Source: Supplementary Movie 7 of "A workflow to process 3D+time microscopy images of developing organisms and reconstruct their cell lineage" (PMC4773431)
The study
The authors image live embryos (zebrafish, ascidian, sea urchin) in 3D over time, use software to detect nuclei and link them into cell lineages, and check the results by eye in a viewer, Mov-IT, that overlays tracking on raw images.

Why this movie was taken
It illustrates the checking of tracked cells in a wild-type zebrafish embryo injected with H2B-mCherry (nuclei) and eGFP-HRAS (membranes) mRNA and imaged by two-photon microscopy at about 26 °C. Grey is one raw optical slice, apparently the nuclear channel. The green dot marks one cell selected from the hypoblast, pink dots a few selected from the epiblast; any descendants of the green cell are also green. Thin lines appear to be tracked paths. The slice is readjusted to follow the green cell, so the view shifts and pink cells need not lie in it. The printed clock is hours post fertilization (hpf), 5.92 to 10.85; the interval appears to be 67 s. No scale bar.

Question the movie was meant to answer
Do the tracked positions stay on the real nuclei over time, and how do the selected cells move and behave during gastrulation?

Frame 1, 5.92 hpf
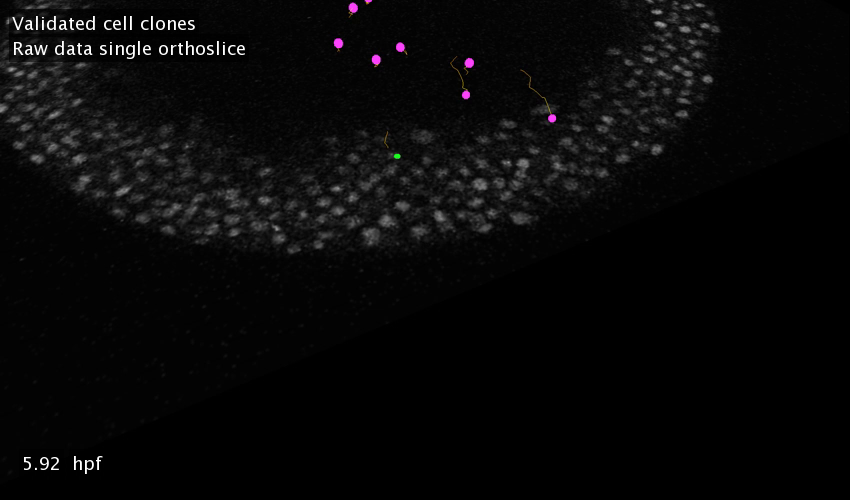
The zebrafish blastoderm is a multilayered sheet of cells over a large yolk, and gastrulation is now turning it into germ layers. In other zebrafish work, the sheet spreads over the yolk by epiboly while mesendoderm precursors internalize at the margin, forming the hypoblast beneath the epiblast. Hypoblast cells then migrate along the yolk and epiblast surfaces, while convergence and extension gather cells dorsally and lengthen the axis. H2B-mCherry, translated from injected mRNA, packages into chromatin, so each nucleus can be followed through movement and division.

At 5.92 hpf the embryo is probably near the start of gastrulation, slightly delayed by the 26 °C temperature. Closely packed nuclei form a curved band several cells deep around a dark, nucleus-poor interior, most likely yolk. The selected hypoblast cell lies on the inner side of this band, as expected for a cell in the deep layer, although internalization itself is not visible here. Most selected epiblast cells project over the dark interior because they lie outside this slice, so their apparent position does not place them in the yolk.

The movie will test whether the tracks stay on real nuclei and whether hypoblast and epiblast cells move differently. The short paths cannot yet show that.

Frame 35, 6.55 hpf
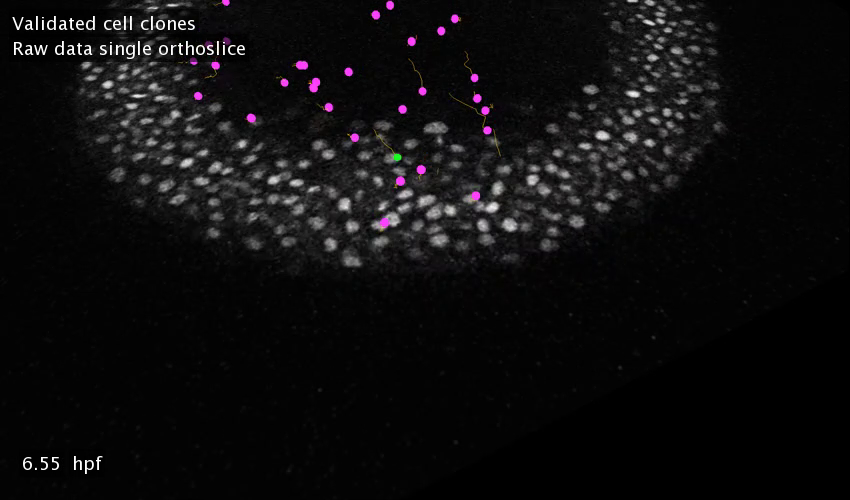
The selected hypoblast cell and the epiblast cells have changed relative position, as expected when two germ layers slide past each other. Because the view stays on the hypoblast cell, several epiblast cells appear to shift from the yolk side to beside it and outward over the band. The thin lines show where most of this comes from: they run ahead of each cell along its coming track, and the hypoblast cell's line points steadily inward over the yolk, several times farther than the lines of most epiblast cells. That fits hypoblast migrating toward the animal pole beneath a slower epiblast. Part of the shift may still be projection, since epiblast cells lie at other depths. The ring of tissue in the slice has also become narrower and its nuclei brighter. The slice is probably rising toward the animal pole with the hypoblast cell, although H2B-mCherry may also be accumulating.

The hypoblast cell shows one marker and no visible division. More epiblast markers are present, some in close pairs: these could be sisters, but cells entering view or overlapping in depth would look the same. A few larger, dimmer nuclei on the yolk-facing edge are possibly yolk syncytial nuclei.

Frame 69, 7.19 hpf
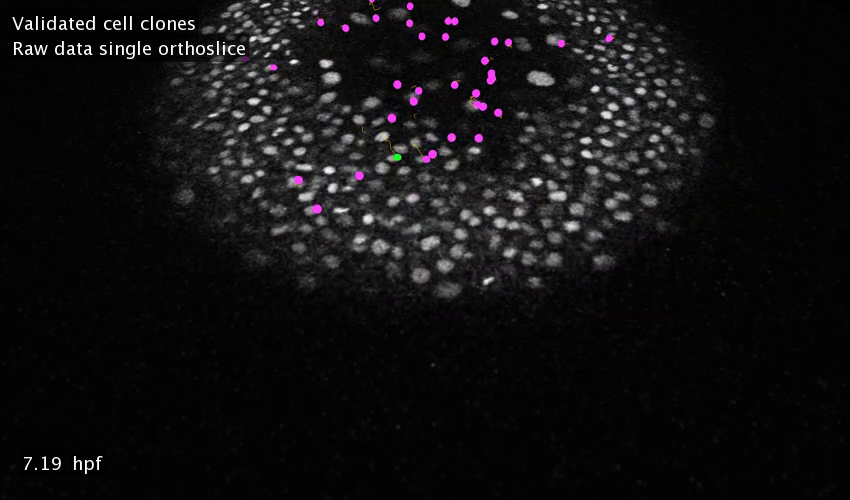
The hypoblast cell probably divides near 6.96 hpf, while it migrates. From 6.84 hpf the track drawn ahead of it forks, and the cell reaches the base of the fork at about 6.96 hpf. Only one daughter keeps a visible marker, because the other has probably gone below the followed slice, which hides markers beneath it; from about 7.1 hpf a separate line ahead of the visible daughter, off to one side, fits her sister's track. The nucleus looks compact and bright near 6.9 hpf, as condensing chromatin would, but its marker covers part of it and no separating chromosomes are seen.

Meanwhile the epiblast keeps sliding past. One close pair of epiblast cells, on the yolk side of the hypoblast cell at 6.55 hpf, moves steadily outward and by 7.19 hpf lies beyond it. Neighbouring selected cells follow the same course, so this looks like sheet movement rather than wandering by single cells.

The nuclear ring has tightened and its dark centre has shrunk, as expected if the slice is climbing with the hypoblast cell. Large, isolated nuclei now stand out against the yolk, strengthening the reading that they belong to the yolk syncytial layer. A few small, intensely bright bars, one at the outer edge, are probably chromosomes condensed in mitosis.

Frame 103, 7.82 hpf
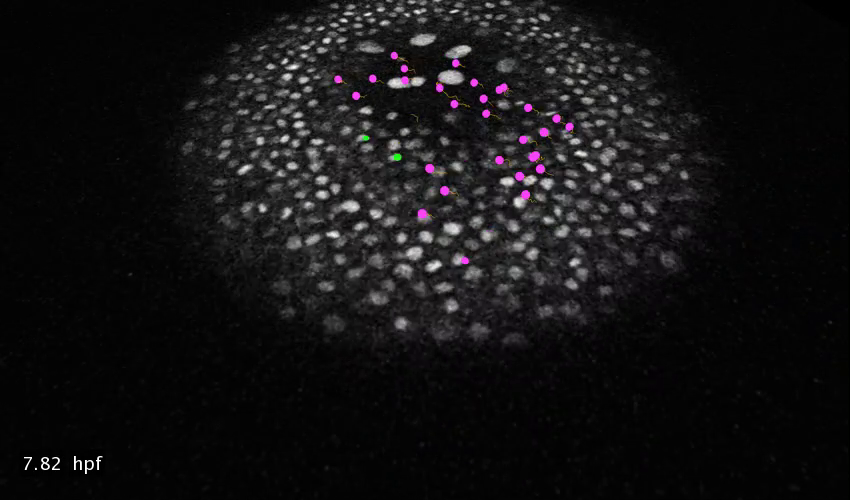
The second hypoblast daughter comes into view at 7.50 hpf. Her marker appears several nuclear diameters from her sister, at the end of a line that already ran there, so this is a cell surfacing through the followed slice rather than a division at that moment. The spacing changes little through 7.82 hpf, so the sisters of the earlier division move together. Internalized mesendoderm thus seems to proliferate while migrating, with daughters carried on by the same movement. Both still border the yolk, as expected for hypoblast. The second marker shrinks at times, probably because this sister lies close to the level of the slice and is partly hidden by it.

Selected epiblast cells keep shifting relative to the sisters, outward from the yolk side and partly sideways, their spacing mostly preserved. This supports two coherent sheets sliding past each other. Some leading epiblast markers disappear, perhaps because those cells pass below the slice or leave the validated region; nothing indicates death. Among the unmarked outer cells, one nucleus forms a bright metaphase-like bar at 7.46-7.52 hpf and splits into two parallel halves at 7.54 hpf, a division caught directly.

The large oval nuclei in the yolk are now sharper, and their size and isolation fit the yolk syncytial layer. In other zebrafish work these nuclei stop dividing before gastrulation, unlike the cells above them.

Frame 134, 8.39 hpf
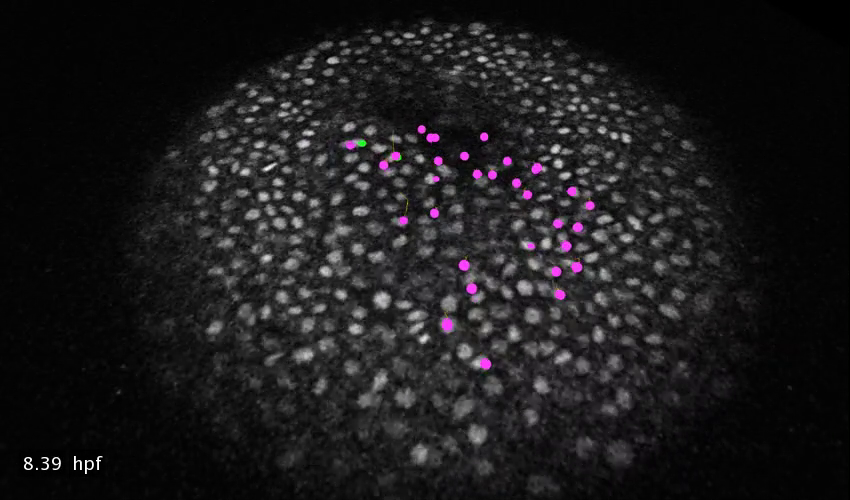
The hypoblast sisters keep migrating as a pair, their spacing almost unchanged and neither visibly dividing again. The second sister's marker shrinks and briefly vanishes several times, as a cell hovering at the level of the slice would. The view is held on the first sister, so their movement appears as displacement of the rest: the dark yolk-side centre shifts toward them, while the tissue's outer edge recedes. That fits advance toward the animal pole, although changing slice height and perspective enlarge the apparent shift.

Selected epiblast cells travel together in the opposite relative direction, now more outward and less sideways than before, so the sliding direction has probably changed a little. Several that lay over the yolk now project onto the sisters, probably passing above them rather than mixing with them. A few tracks are longer than their neighbours', reflecting either faster cells or linking errors.

The large yolk syncytial nuclei leave the slice by about 8.3 hpf, as expected if the hypoblast cells carry it above the yolk surface. A bright bar among the outer nuclei again suggests mitosis.

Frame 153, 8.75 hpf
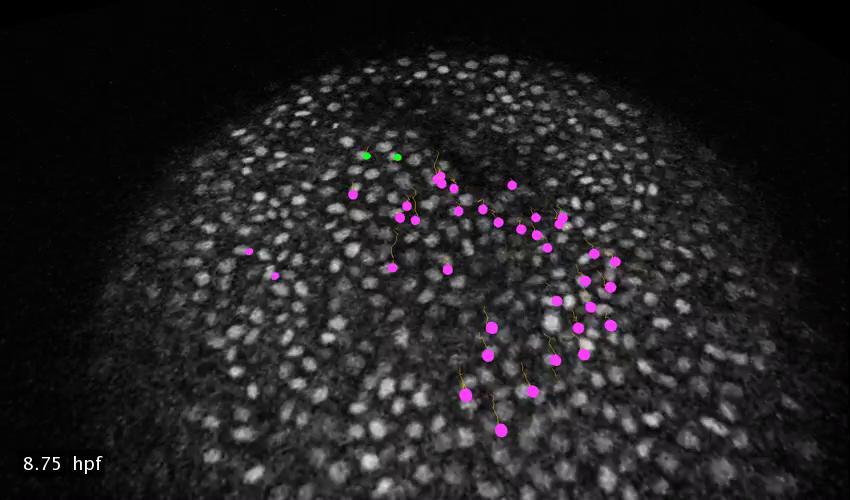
The epiblast keeps sliding over the migrating hypoblast, and the selected cells that projected onto the two sisters at 8.39 hpf have now cleared them on the outer side. That passage supports layers crossing at different depths rather than mixing. The sisters stay together, neither divides, and their spacing hardly changes.

The selected epiblast cells move steadily and nearly in parallel, mostly outward, with neighbours largely keeping their order. This is probably collective movement, with the sisters' own advance included because the view follows them. Cells farther out shift more, but perspective exaggerates this, so it need not be a speed gradient.

Nuclei now fill much of the former dark centre, so the slice has probably risen off the yolk and cuts obliquely through the tissue. Some outer markers sit on or beside bright nuclei, consistent with accurate tracking where cells meet the slice. Several markers appear singly, more likely cells entering the displayed selection than new divisions.

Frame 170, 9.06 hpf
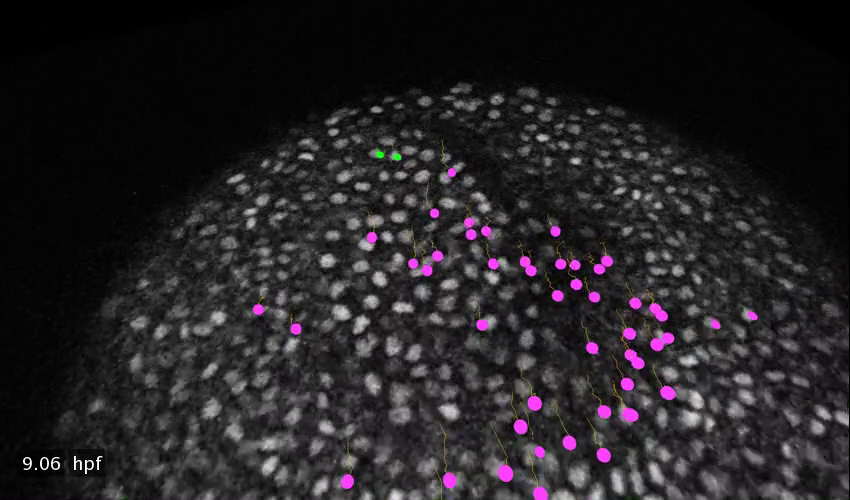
The epiblast sheet is still sliding past the hypoblast sisters, in one coherent movement. At least two single epiblast markers, in the group on the far side from the sisters, become close pairs between about 8.75 and 8.90 hpf, and each pair then travels together to 9.06 hpf. Daughters would behave this way, but the new marker in each pair first appears small and partly hidden, as a cell rising through the slice beside its neighbour would, and no mitotic figure is clear beneath them. Division is therefore possible but not shown. Other new markers appear without a neighbour and probably surface in the same way.

The hypoblast sisters draw closer, their spacing falling gradually by nearly half, which ends the near-constant separation of earlier notes. Mediolateral convergence could do this, but so could tilting of the tissue away from the viewer. The selected epiblast cells do not narrow in the same way; their field even widens slightly, perhaps through perspective.

A nucleus-poor oblique band now runs beyond the sisters, possibly the slice passing through a gap between layers or near the yolk; without the membrane signal it cannot be identified.

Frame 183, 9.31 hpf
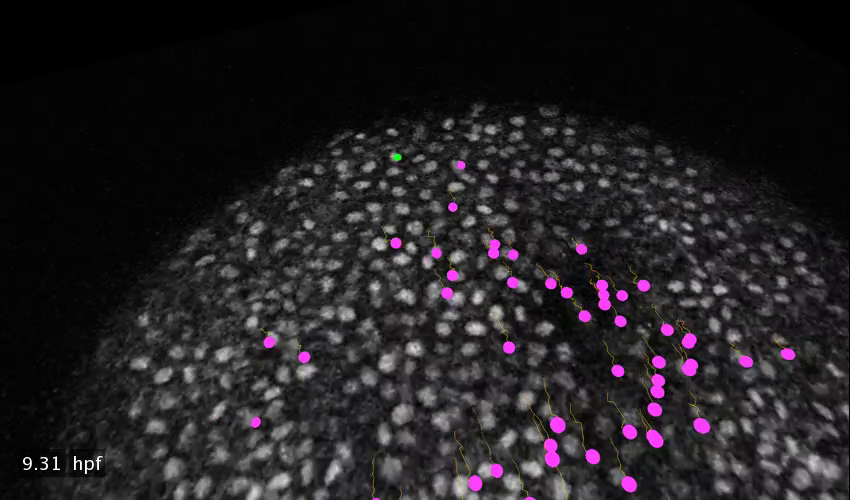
The epiblast keeps sliding past the hypoblast, and its cells now also change neighbours locally. The movement of the selected cells relative to the hypoblast is oblique, outward with a clear sideways component. Since cells on both sides of the group share it, and the tissue outline and nucleus-poor band shift the same way, part of it must come from the followed hypoblast cell's own movement.

Within the group, a side-by-side pair and its neighbour become a short file between about 9.14 and 9.23 hpf, and another trio strings out along the direction of travel. This could be intercalation, which narrows and lengthens tissue in zebrafish convergence and extension, but cells at different depths would look similar. The group as a whole does not narrow.

One hypoblast sister sinks out of the followed slice. Her marker shrinks to a sliver over a nucleus between 9.12 and 9.14 hpf and is gone by 9.16 hpf, while a nucleus remains visible at that place. The marker is probably hidden beneath the slice, so the cell has neither died nor necessarily lost its track. The followed sister does not divide.

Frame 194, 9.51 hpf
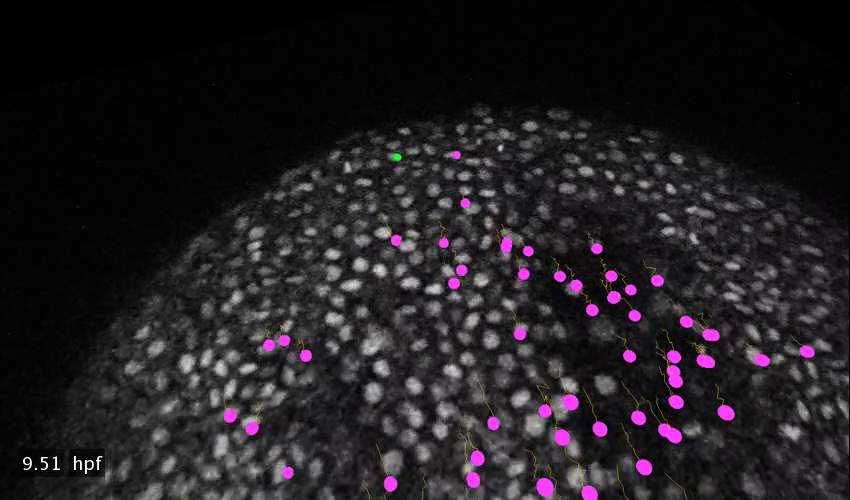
The relative sliding between hypoblast and epiblast loses its outward direction. Most selected epiblast cells now drift sideways and slightly back toward the hypoblast cell, with those farthest out returning most. The hypoblast cell has probably slowed or turned late in gastrulation, because a shared change across many epiblast cells is most simply explained by movement of the followed cell. A change in viewing depth could contribute. The epiblast group on the near side of the hypoblast cell barely moves while the far group drifts away, so the field widens and shows no convergence.

The longer file of epiblast cells persists without lengthening, but the shorter file partly collapses as two markers overlap. This weakens the case for intercalation there and favours cells crossing at different depths.

In the near group, one marker becomes a close pair by 9.34 hpf and stays paired. The new member starts small and reaches full size by 9.36 hpf, so it more likely surfaced through the slice than arose by division, and no mitotic figure is seen there. A second marker appears farther from its neighbour and may simply have entered the selection. The followed hypoblast cell does not divide.

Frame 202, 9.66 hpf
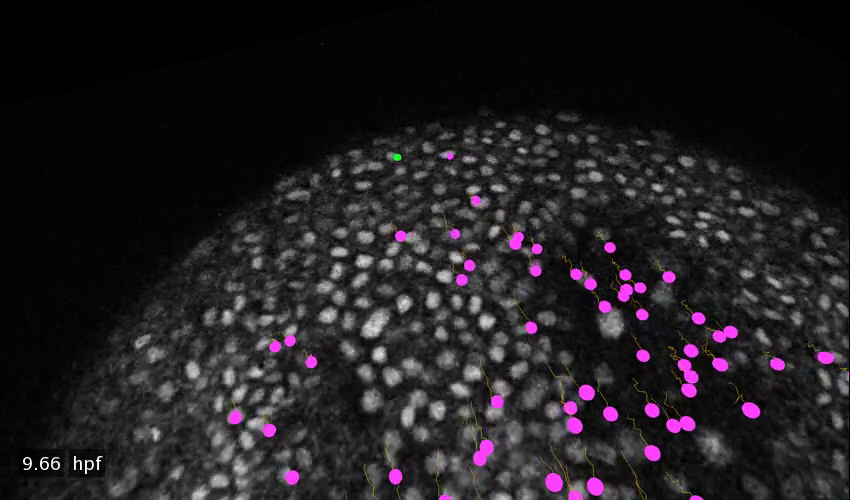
The epiblast keeps its late-gastrulation drift relative to the hypoblast cell: most selected cells move sideways and slightly back toward it, those in the far group more than the near group. The motion is shared and steady, so continued slowing or turning of the followed cell remains the simplest explanation. That cell stays single.

The slice now reaches the yolk surface, because a large, mottled nucleus, several times the size of its neighbours, sharpens within the nucleus-poor band by 9.59 hpf and fainter ones appear nearby. They are probably yolk syncytial nuclei, which identifies much of this band as yolk rather than a gap between layers. The epiblast markers over it must therefore lie at another depth. A nucleus-rich strip between two dark regions could be thickened axial mesendoderm, but this is a guess.

One epiblast marker resolves into a touching pair by 9.53 hpf, which then rotates; division or depth overlap could explain it. The longer file persists without lengthening, so convergent extension remains unshown here.

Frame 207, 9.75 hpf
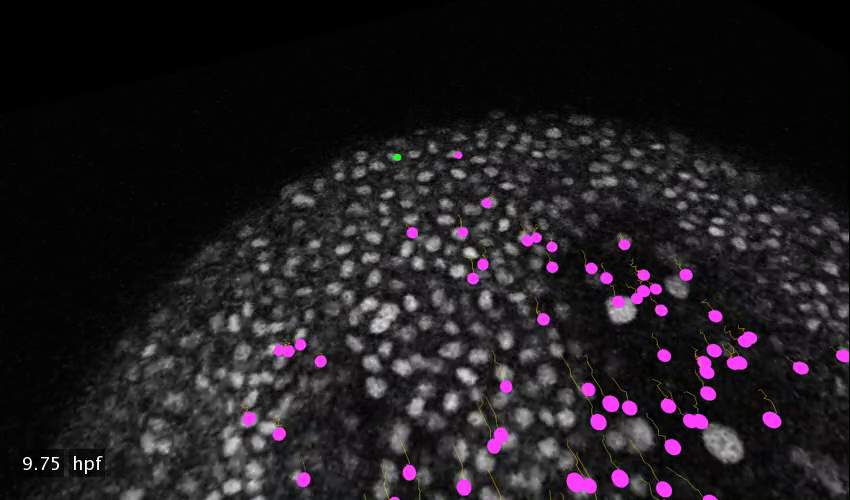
The yolk syncytial nuclei now help explain the late drift. As several large, mottled nuclei sharpen beneath the far epiblast group, they shift in roughly the same direction as the selected epiblast cells: sideways, and in places slightly back toward the hypoblast cell. A displacement shared by the yolk surface and the epiblast is better explained by movement of the followed hypoblast cell than by active epiblast migration, although the yolk nuclei can also move and the slice may be tilting. One epiblast marker overlaps a yolk syncytial nucleus, but this is probably depth projection rather than a tracking match.

New epiblast markers here are weak evidence for proliferation. In the near group, one marker becomes a touching pair at 9.70 hpf and then separates slightly, but its new member first appears small beside a nucleus already in the slice, as a cell surfacing from below would. In the far group, another marker resolves into a close pair by 9.73 hpf, where overlap is common. No mitotic figure accompanies either. The followed hypoblast cell does not divide, and the epiblast group still shows no clear narrowing.

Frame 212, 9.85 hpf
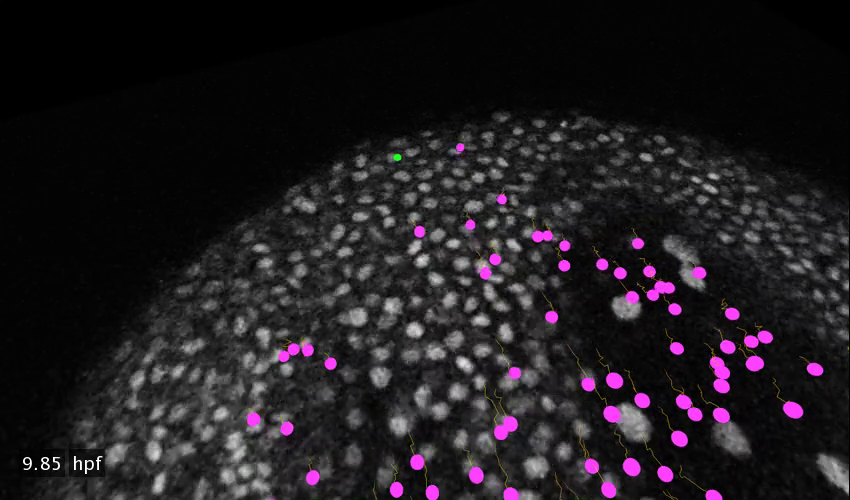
The epiblast now appears to slip over the yolk surface, so the late drift is not all movement of the followed hypoblast cell. The yolk syncytial nuclei and nearby epiblast cells share most of their shift back toward the hypoblast cell, but many epiblast cells move farther sideways. One epiblast marker, for example, passes from over a yolk nucleus to its edge. This qualifies my 9.75 hpf reading, although parallax between depths could exaggerate the slip. Some yolk nuclei sharpen by 9.83 hpf while another fades, so the slice is tilting or changing depth across the yolk; the two adjoining nuclei it reveals need not have divided.

In the far group, one close epiblast pair opens steadily to nearly three times its spacing, while another merges into one apparent marker. Cells at different depths are therefore crossing in projection, and close pairs there are weak evidence for division. The hypoblast cell remains single, and the epiblast field still does not narrow.

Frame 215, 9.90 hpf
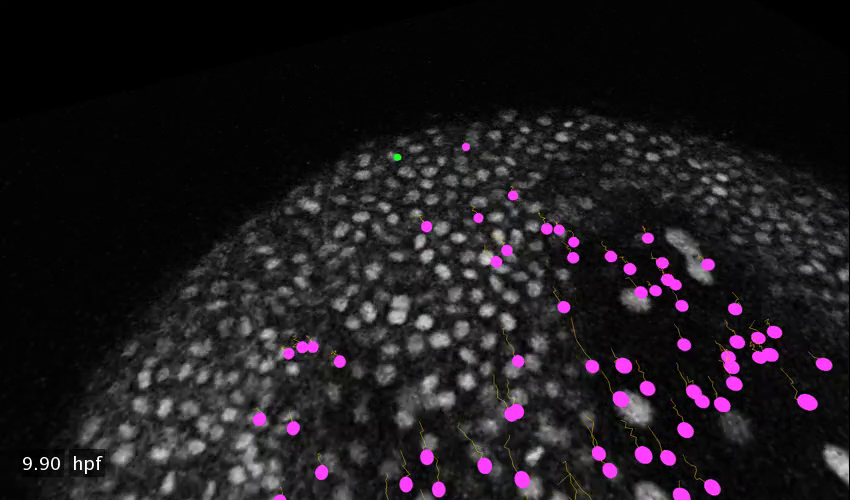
The yolk surface and the epiblast now move nearly together relative to the hypoblast cell, so little new slip is visible. Yolk syncytial nuclei and the epiblast markers over them shift sideways and back by similar amounts, and one marker stays at the edge of its nucleus. This weakens the active epiblast slippage I proposed at 9.85 hpf and again favours movement of the followed hypoblast cell, which remains single.

The yolk layer itself is being cut at a changing depth: two large nuclei dim, while the adjoining pair sharpens into a dumbbell. That could be one lobed nucleus or two touching ones, and is not evidence of division.

In the far group, one epiblast marker separates into a pair from 9.87 hpf, whereas another pair closes until it overlaps, so division and depth crossing remain hard to tell apart. Firmer evidence of proliferation is an unmarked nucleus near the yolk that appears as a compact, intensely bright bar by 9.88 hpf, probably condensed mitotic chromosomes.

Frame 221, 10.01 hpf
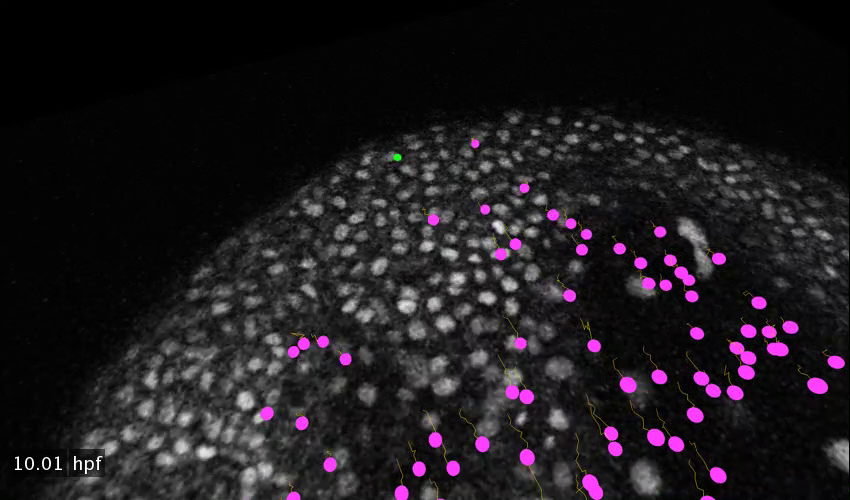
The unmarked cell near the yolk divides. Its metaphase-like bar holds until 9.98 hpf, and at 10.00 hpf it is replaced by two short bright bars that face each other across its former place, still separate at 10.01 hpf. These are chromosome sets parting in anaphase, so cells at this level are still proliferating.

The epiblast and yolk surface keep shifting together relative to the hypoblast cell, sideways and back toward its level. The yolk syncytial nuclei move about as far as the epiblast cells over them, which further supports movement of the followed cell and leaves little sign of epiblast slip. Cells farther out shift back most, so perspective or tilt contributes. In embryos at 28.5 °C gastrulation ends near 10 hpf; this cooler one is probably still completing it.

Two selected epiblast pairs open. One, touching at 9.90 hpf, separates steadily, and in the near group another roughly doubles its spacing. Both could be sisters moving apart after division, or cells crossing in depth.

One lobe of the dumbbell-shaped yolk nucleus briefly vanishes and returns, so its two parts probably lie at different depths. The followed hypoblast cell does not divide and the epiblast field does not narrow.

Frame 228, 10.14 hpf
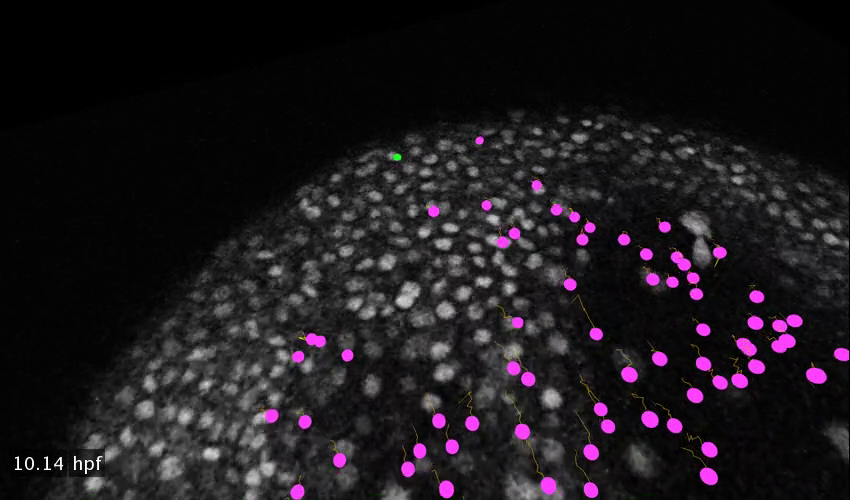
The dividing unmarked cell near the yolk and the nucleus-rich strip completes mitosis. Its two bright chromosome sets, parted since 10.00 hpf, move on to about one and a half times their first spacing by 10.05 hpf, as in late anaphase or telophase. They dim from 10.07 hpf and are hard to see by 10.09 hpf, through chromatin decondensation or a change of slice depth. From bar to parted sets takes about ten minutes.

The epiblast continues back toward the hypoblast cell's level, and yolk syncytial nuclei shift the same way. Nearest the viewer, cells on either side of the strip now also edge toward it, narrowing that part of the field by less than a tenth. This is a first hint of convergence, but perspective could produce much of it.

In the near group, a pair that had opened closes while its neighbour separates, favouring depth crossing. The dumbbell yolk nucleus now shows a clearer waist, probably as the slice cuts it differently. The followed hypoblast cell does not divide.

